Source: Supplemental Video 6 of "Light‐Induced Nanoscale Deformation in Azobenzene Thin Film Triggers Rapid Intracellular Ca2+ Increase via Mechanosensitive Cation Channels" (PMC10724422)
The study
The authors grow epithelial cells on a fibronectin-coated, light-responsive azobenzene film (DR1-glass). Scanning a 488 nm laser over chosen areas makes the film surface move on the nanometre scale beneath the cells. They ask whether and how cells sense this, using drugs and gene knockouts.

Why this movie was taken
It is one of the drug-treatment experiments. An MDCK II (dog kidney) monolayer was treated with cytochalasin D (10 µg/ml), which inhibits actin polymerisation. Cells express the red calcium sensor jRCaMP1b, shown in grey (brighter when cytosolic calcium is higher). By the methods, about 10 baseline frames are followed by one round of film stimulation in 15 rectangles (3 × 5, each 1.4 × 80 µm; 346 µW/µm²), then 121 more frames. The rectangles are not marked in the first and last frames. Single confocal view, about 1.23 s per frame; the clock (minutes:seconds) runs from 00:00 to 02:39. Scale bar 20 µm.

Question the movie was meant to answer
What does cytosolic calcium do over time in cytochalasin D-treated cells when the film beneath them is stimulated?

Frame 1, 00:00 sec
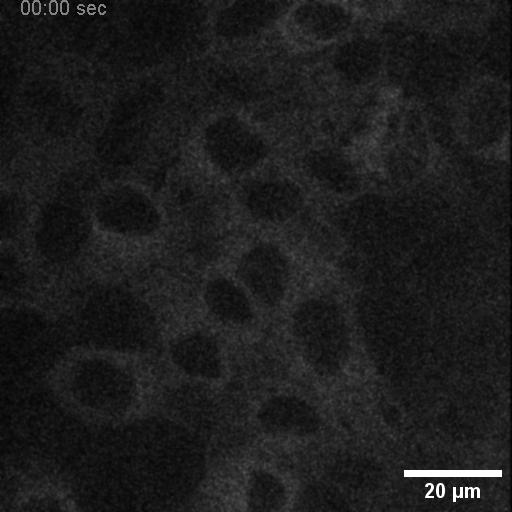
These MDCK II cells form a kidney epithelial sheet, attached to one another by junctions and gripping the fibronectin-coated film through integrins. Normally, actin filaments link those adhesions to the contractile cortex, so a pull from below can spread tension through the cell and its membrane. In other cells, such tension can open stretch-sensitive channels like Piezo1 and admit calcium, which stores in the endoplasmic reticulum may then amplify. Here cytochalasin D caps filament ends and blocks their growth, which should weaken that link. The experiment asks whether cells still raise calcium when the film moves beneath them, or whether sensing needs an intact actin network.

At this point, before stimulation, the cells appear to be at rest: jRCaMP1b gives a dim signal throughout the cytoplasm, and no cell stands out with the strong, cell-wide brightness expected of a calcium surge. The nuclei are dark ovals, as expected if the sensor is largely kept out of them, so the readout is cytosolic. Modest differences between cells, including some that are nearly dark, probably reflect unequal sensor expression or focal height as much as calcium, so each cell is best compared with its own baseline. Actin is unlabelled, so the drug's effect on it cannot be judged here.

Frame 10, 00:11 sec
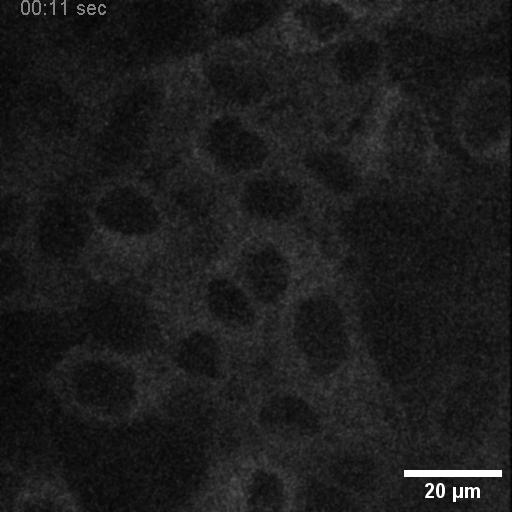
The cells hold their cytosolic calcium near the resting level throughout this interval. jRCaMP1b stays dim, its differences between neighbouring frames are mostly flicker, and no wave passes from cell to cell. At most, the cytoplasm beside one nucleus in the upper part of the sheet becomes slightly brighter near the end, making that nucleus easier to see. This could be a small spontaneous calcium rise, but a slight change in focal height would look similar.

By the stated protocol, these 11 seconds cover roughly the pre-stimulation baseline, so the quiet says nothing yet about sensing of the film. It does suggest that cytochalasin D is not keeping these cells in continuous calcium spiking at this stage: calcium pumps in the plasma membrane and endoplasmic reticulum are probably balancing leak. The nuclei keep nearly the same shapes and neighbours, so no large-scale retraction of the sheet is evident, and later brightening can be compared cell by cell.

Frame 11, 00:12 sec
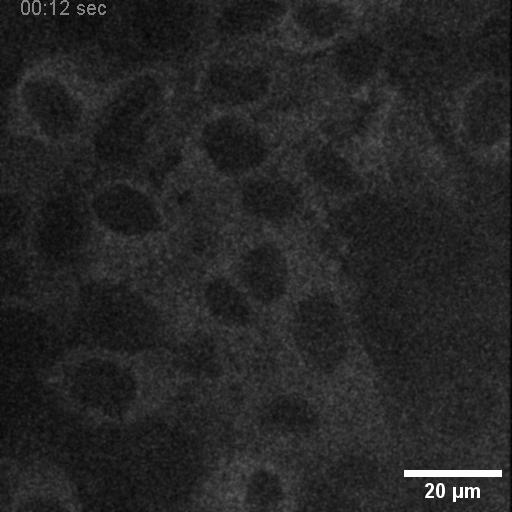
One cell at the upper left of the sheet is probably starting to raise its cytosolic calcium. Within about a second its cytoplasm goes from barely detectable to a visible jRCaMP1b ring around the nucleus, about twice the gain of its surroundings. A small patch of cytoplasm in the upper centre also gains slightly more than the cells around it. By the protocol this should be the first image after the film was stimulated, so the timing fits a response to it. Entry through stretch-sensitive channels or release from the endoplasmic reticulum could both act this fast, and some mechanical coupling would then have survived cytochalasin D.

The weaker brightening of everything else is probably not calcium. It arrives everywhere at once, and it adds a similar amount to nuclei and nearly dark areas as to bright cytoplasm, increasing only gradually across the field. A background change left by the laser, in the film or the optics, would do this; a cytosolic rise should stop at the nuclei. Some nuclei also lose contrast, one near the lower centre most clearly, so a slight focus change may contribute. A true calcium rise should keep growing and then decay in the same cells, whereas background or focus should simply persist.

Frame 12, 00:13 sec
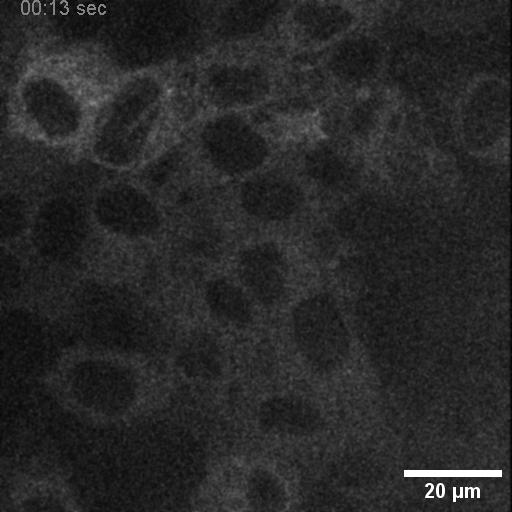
A few cells in the upper part of the sheet are now raising cytosolic calcium, while most others stay where the sheet-wide step left them. In the upper-left cell, the jRCaMP1b signal around the nucleus climbs steeply to several times its gain of a second ago. The cytoplasm around the adjacent elongated nucleus now brightens too, and so does a patch in the upper centre. Growth in the same cells, with no further change in the wider sheet, separates a calcium rise from the general background step. The elongated nucleus gains a sharper rim and an internal streak, perhaps a fold in its envelope; brighter cytoplasm around it could be enough to reveal both, though focus may help.

If this is a response to the film, cytochalasin D has not abolished it in every cell; remaining cortical actin or direct membrane deformation could still gate channels. The elongated cell and the upper-centre patch join within about a second of the first cell, so a signal shared through gap junctions and separate responses look alike at this sampling. Spontaneous activity is not excluded.

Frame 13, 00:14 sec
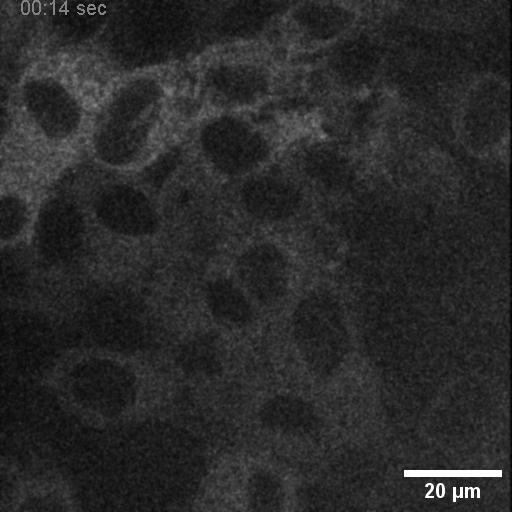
Calcium is now rising in another cell, at the left edge directly below the first responder. Its cytoplasm, dark a second ago, brightens right around its own nucleus and stops sharply at the still-dim cell beside it. The cytoplasm around the elongated nucleus and the upper-centre nucleus next to it also brightens, while the first responder's perinuclear ring stops strengthening and looks more even. Because the new signal fills one cell's territory while adjacent nuclei stay in place, a true calcium rise is now much more likely than a focal shift.

The active group is growing among neighbours, while most of the lower and right sheet stays near rest. Calcium or IP3 passing through gap junctions, or released ATP, could recruit cells this way, but cells responding separately after different delays would look the same. If the film is the trigger, some sensing persists in cytochalasin D, perhaps through residual cortex or the membrane itself; without an untreated comparison, its strength cannot be judged.

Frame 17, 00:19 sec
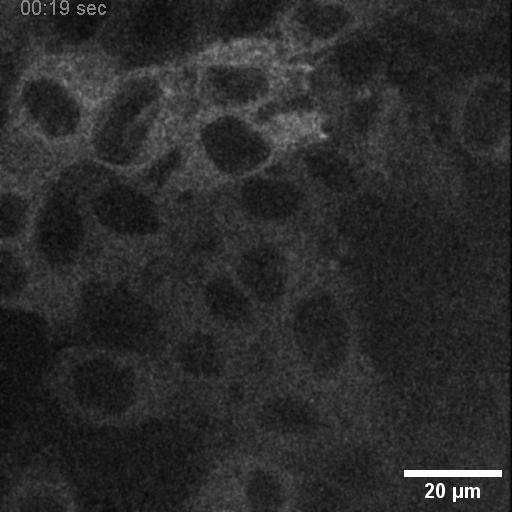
The left-edge cell is already clearing its calcium while the upper-centre cells are still gaining. Its jRCaMP1b signal has lost about half of its rise since the 14 s peak, probably as pumps return calcium to the endoplasmic reticulum and out of the cell. The upper-left cell and the cell with the elongated nucleus behave differently: both have levelled off and hold nearly all of their rise. A decline in one cell beside a plateau in another, with nuclei in place, argues for real calcium changes rather than a lasting focal shift.

Farther down the left edge, cytoplasm brightens more weakly from about 15 s, revealing another nucleus, peaks near 18 s and is beginning to fade. This rise stops abruptly at a cell that stays dark, perhaps because it is unresponsive or expresses little sensor. The upper-centre cytoplasm strengthens until it outlines its nuclei, and the edge of the top cell facing it begins to brighten. These staggered starts resemble a short-range intercellular wave, perhaps carried by IP3 through gap junctions or by ATP, although independent delayed responses remain possible. Most of the lower and right sheet stays quiet, so any response surviving cytochalasin D is patchy so far.

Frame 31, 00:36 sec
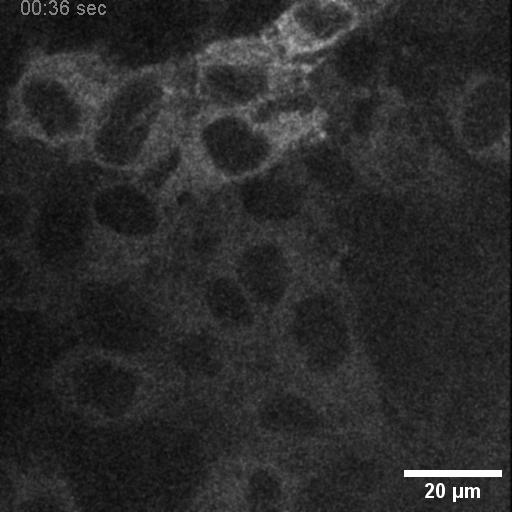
The left-edge cells finish a brief calcium transient while a cell at the top of the sheet slowly develops its own. The left-edge jRCaMP1b signal is half gone by about 21 s and back at its post-step level by about 25 s, roughly ten seconds after it rose, and stays there; pumps returning calcium to the endoplasmic reticulum and out of the cell would do this. The upper-left cell and its neighbour with the elongated nucleus instead keep most of their rise, so the upper-left signal ends at a sharp border against the recovered cell below.

The top cell, next to the still-active upper-centre group, brightens throughout the interval and is now the strongest in view. The end facing that group leads, and the far end follows several seconds later. This order fits calcium or a messenger entering from the active neighbour and spreading through the cell, although overlap between the two cells could mimic it. Such a slow climb suggests sustained entry or release outpacing clearance; cell rounding or thickening under cytochalasin D could contribute. Cytoplasm around the upper-right nucleus rises only faintly, and the lower sheet stays quiet, so activity remains local and unsynchronised rather than sheet-wide.

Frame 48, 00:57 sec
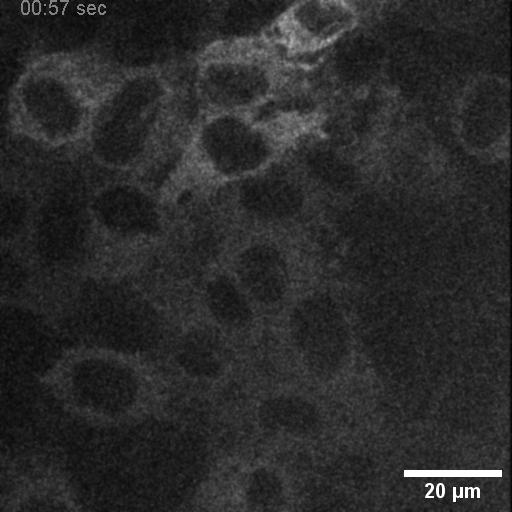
The top cell completes its slow calcium rise at about 46–49 s and then begins to dim, while the rest of the upper group drifts back at different rates; no other clear transient starts. Around the elongated nucleus, jRCaMP1b loses about half of its rise, while the upper-centre cell beside it holds its signal and its cytoplasm below the nucleus stands out with a sharp edge. Neighbours in contact are therefore recovering at different rates, which suggests that each cell sets its own balance of calcium entry, release and pumping, with little equalisation through any gap junctions.

The top cell remains the strongest. Its long, rounded peak, unlike the ten-second transient at the left edge, probably reflects continuing calcium entry or release; sensor content or thickness alone cannot explain it, because the same cell was far dimmer before it responded. In the lower left, a perinuclear ring becomes slightly clearer, but its nucleus also sharpens, so focus may explain it. Most of the sheet remains quiet: any response under cytochalasin D has not spread further.

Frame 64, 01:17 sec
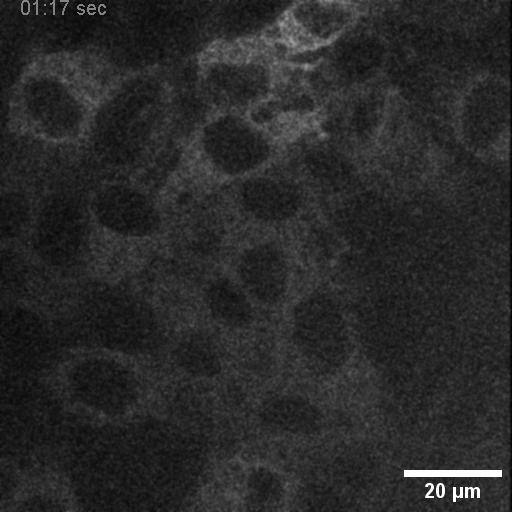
The cell with the elongated nucleus completes its recovery in this interval, and the upper-centre cell beside it starts its own. Around the elongated nucleus, jRCaMP1b falls back to the level of non-responding cytoplasm by about 75 s, ending a plateau-shaped transient of roughly a minute. Below the upper-centre nucleus the signal drops by about half, until its once-sharp edge nearly merges with the neighbouring cytoplasm, while the nucleus stays in place and clearly outlined. Calcium pumps are probably now outpacing entry or release. The quiet central cytoplasm does not dim, so uniform photobleaching is unlikely to explain these losses.

The top cell also weakens but remains the strongest, and the upper-left cell still keeps more than half of its rise, so recovery is uneven even between touching cells. The lower-left ring seen earlier fades again, giving no support for a sustained calcium rise there. Beside the upper-centre nucleus, dark compartments become better outlined, perhaps vacuoles or gaps between cells as the cells slowly change shape or height.

No new transient or spread appears. Any response under cytochalasin D now looks like a local, slowly decaying one, without renewed spiking.

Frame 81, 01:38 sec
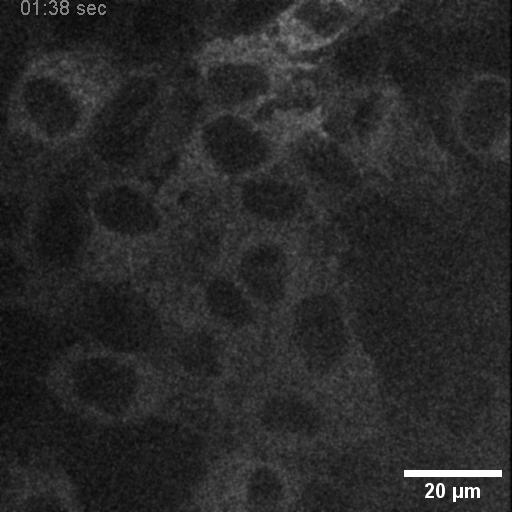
The responding cells continue to recover, and no new calcium transient begins. The top cell loses jRCaMP1b signal gradually, bringing it closer to the upper-centre cytoplasm beside it, and the upper-left perinuclear signal weakens slightly. Slow clearance, with pumps only just outpacing residual entry or release, would produce this. Central and lower cells stay level, so bleaching can add little. The top, upper-left and upper-centre cells still hold about half of their peak rise, whereas the cell with the elongated nucleus is back at rest. Because most of the responding cytoplasm was no brighter than its surroundings before stimulation, its remaining contrast probably still reports raised calcium rather than more sensor.

Beside the upper-centre nucleus, the dark compartments change outline within seconds, and their once-rounded rims become narrower and less complete while the adjacent nucleus stays put. They may be vacuoles or folds of cell border shifting through the focal plane; a weakened cortex could allow this, but actin is not visible. The upper-right nucleus also gains a clearer rim without a matching rise in the surrounding cytoplasm, which favours focus over calcium.

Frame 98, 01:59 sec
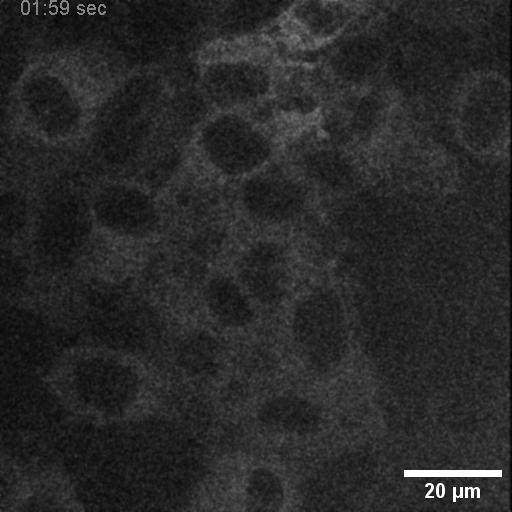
The upper cells are still clearing calcium slowly, and no new transient begins in these 21 seconds. The top cell loses about a third of its remaining jRCaMP1b rise and the upper-left perinuclear cytoplasm a little, while the left-edge cells that fired early remain at rest. They therefore do not fire again about 100 seconds after their transient. This could mean that the trigger was brief, or that channels or release sites have inactivated; without a second stimulus these cannot be separated.

The cytoplasm beside the upper-centre nucleus keeps its brightness relative to its surroundings, while the dark compartments bordering it keep changing outline. It matched its surroundings before stimulation, so this contrast probably means calcium is still raised there, with entry or release nearly balancing the pumps; local thickening could add to it. Nuclei keep their positions and neighbours, so the sheet remains cohesive under cytochalasin D at this timescale; the blurring of one central nucleus is probably a focus change.

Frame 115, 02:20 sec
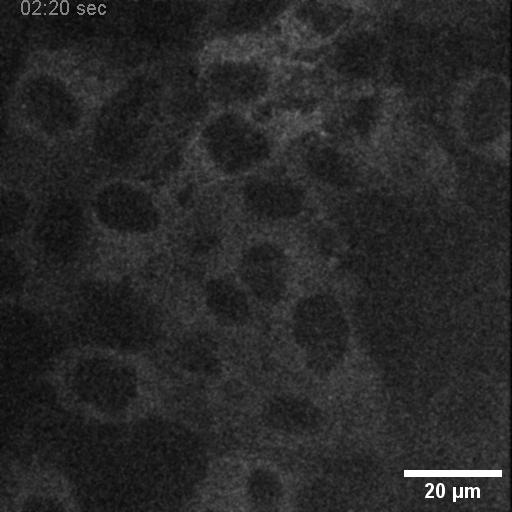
The upper responders keep approaching rest, and no cell starts a new transient. In the top cell and the upper-left perinuclear cytoplasm, jRCaMP1b loses roughly two fifths of what remained of its rise, and the upper-centre cytoplasm loses less, so it now stands out most. Slow calcium clearance fits this, because non-responding cells stay level and bleaching should have dimmed them too; the top cell's fine borders also blur, so focus may contribute. The early left-edge responders stay at rest about two minutes after their transient, so the response shows no sign of oscillating.

The central nucleus that had blurred is clearly outlined again while its surrounding cytoplasm hardly changes, supporting the earlier reading that focus, not calcium, was responsible. Neighbouring nuclei also sharpen and soften without moving apart, so the sheet stays cohesive despite cytochalasin D. The non-responding cells show that calcium handling can still hold a steady level, whether or not the local rises were triggered by the film.

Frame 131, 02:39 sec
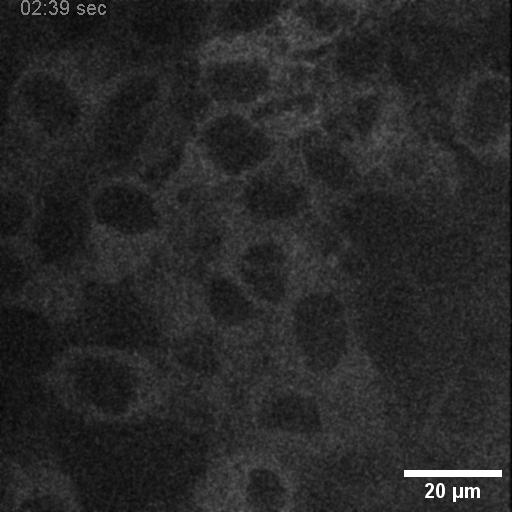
The cells end the movie with most responders near rest and no clear new transient. The jRCaMP1b signal keeps slipping in the top cell and the upper-left perinuclear cytoplasm, which retain less than a fifth of their peak rise, and beside the upper-centre nucleus, where about a third remains. Clearance there is slow and unfinished; the adjoining dark compartments also stretch into a slit, so shape or focus contributes. In the last two frames a faint patch brightens along the left edge, where cytoplasm had briefly fired near 18 s. It exceeds the usual flicker, but it comes too late to tell a second calcium rise from focus.

Over the whole movie, a few cells in the upper and left sheet raised calcium from about 12 s, some for roughly ten seconds, one for about a minute and others for most of the recording, without sheet-wide spread. If the film triggered this, some sensing probably survives cytochalasin D, perhaps through residual cortex or membrane. Whether the drug weakened the response, or the rises were spontaneous, needs repeated untreated and unstimulated comparisons.

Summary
MDCK II cells grip the film through integrins linked to actin, which cytochalasin D should weaken. Cytosolic calcium reflects entry and store release against pumping. jRCaMP1b shows a quiet sheet until about 11 s. At 12 s the whole field steps up, nuclei and dark areas included, and stays up: probably a background change left by stimulation rather than calcium. Above that step, an upper-left cell starts to rise at 12 s, followed at 13 s by the cell with the elongated nucleus and clearly by an upper-centre patch. A left-edge cell joins at 14 s and cytoplasm below it from about 15 s; both recover by about 25 s. A top cell climbs from about 18 s, from the end facing the upper-centre group, is the strongest by 36 s and peaks near 46–49 s. The cell with the elongated nucleus is back at rest by about 75 s. The other upper cells still hold about half of their rise at 01:38; by 02:39 the top and upper-left cells keep less than a fifth, and the upper-centre cytoplasm about a third. Most lower and right-hand cells stay flat, which argues against bleaching, and no cell clearly fires twice.

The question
In these cytochalasin D-treated cells, calcium is low at baseline, rises in a local upper and left group from about 12 s, and recovers over ten seconds to more than two minutes. Most other cells barely change. The movie answers the time-course question clearly: compare 00:00, 00:13, 00:36, 01:38 and 02:39. The step at 12 s dates the stimulation, and the first cell responds in that same frame, so a link is likely; but the rectangles are unmarked and there is no unstimulated or laser-only control. In the paper's normal-condition movie, cells across much of the field brighten in the first two frames, so the response here looks more restricted, but one movie each, with different expression and display, cannot establish a weakening. Survival of some sensing is plausible: in HEK293 cells, PIEZO1 is gated by bilayer tension and the cortex shields it, although cytochalasin D markedly reduces indentation-evoked PIEZO1 currents (PMC4735864).

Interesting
1. The upper-left responder is almost invisible at 00:00 yet bright at 00:13, while the lower-left cell with a clear resting ring gains no more than the background. Low resting signal therefore need not mean missing sensor; responsiveness may differ between cells, or no rectangle lay beneath the silent one. Confidence is moderate. Marked rectangles, a co-expressed reference fluorophore and ionomycin calibration would test this.

2. Touching cells rise at staggered times and recover at different rates: about ten seconds at the left edge, a minute around the elongated nucleus, longer above. The top cell brightens first at the end facing active neighbours. This could be a short-range relay by IP3 or ATP with cell-specific clearance, or independent responses. I am confident of the uneven timing, not of a relay. Gap-junction blockers, apyrase and single-cell stimulation would separate these.

3. The elongated nucleus shows an internal streak at 00:13 and 00:36, not seen at 00:00 and faint at most by 01:38, after its cytoplasm has dimmed. A similar line appears in a nucleus of the normal-condition movie once its cytoplasm brightens, so the drug is not required. It might be an envelope fold filled by brighter cytoplasm and so made visible, or one formed under load. Confidence is low. Fast z-stacks with a lamin marker, with and without stimulation, would test it.

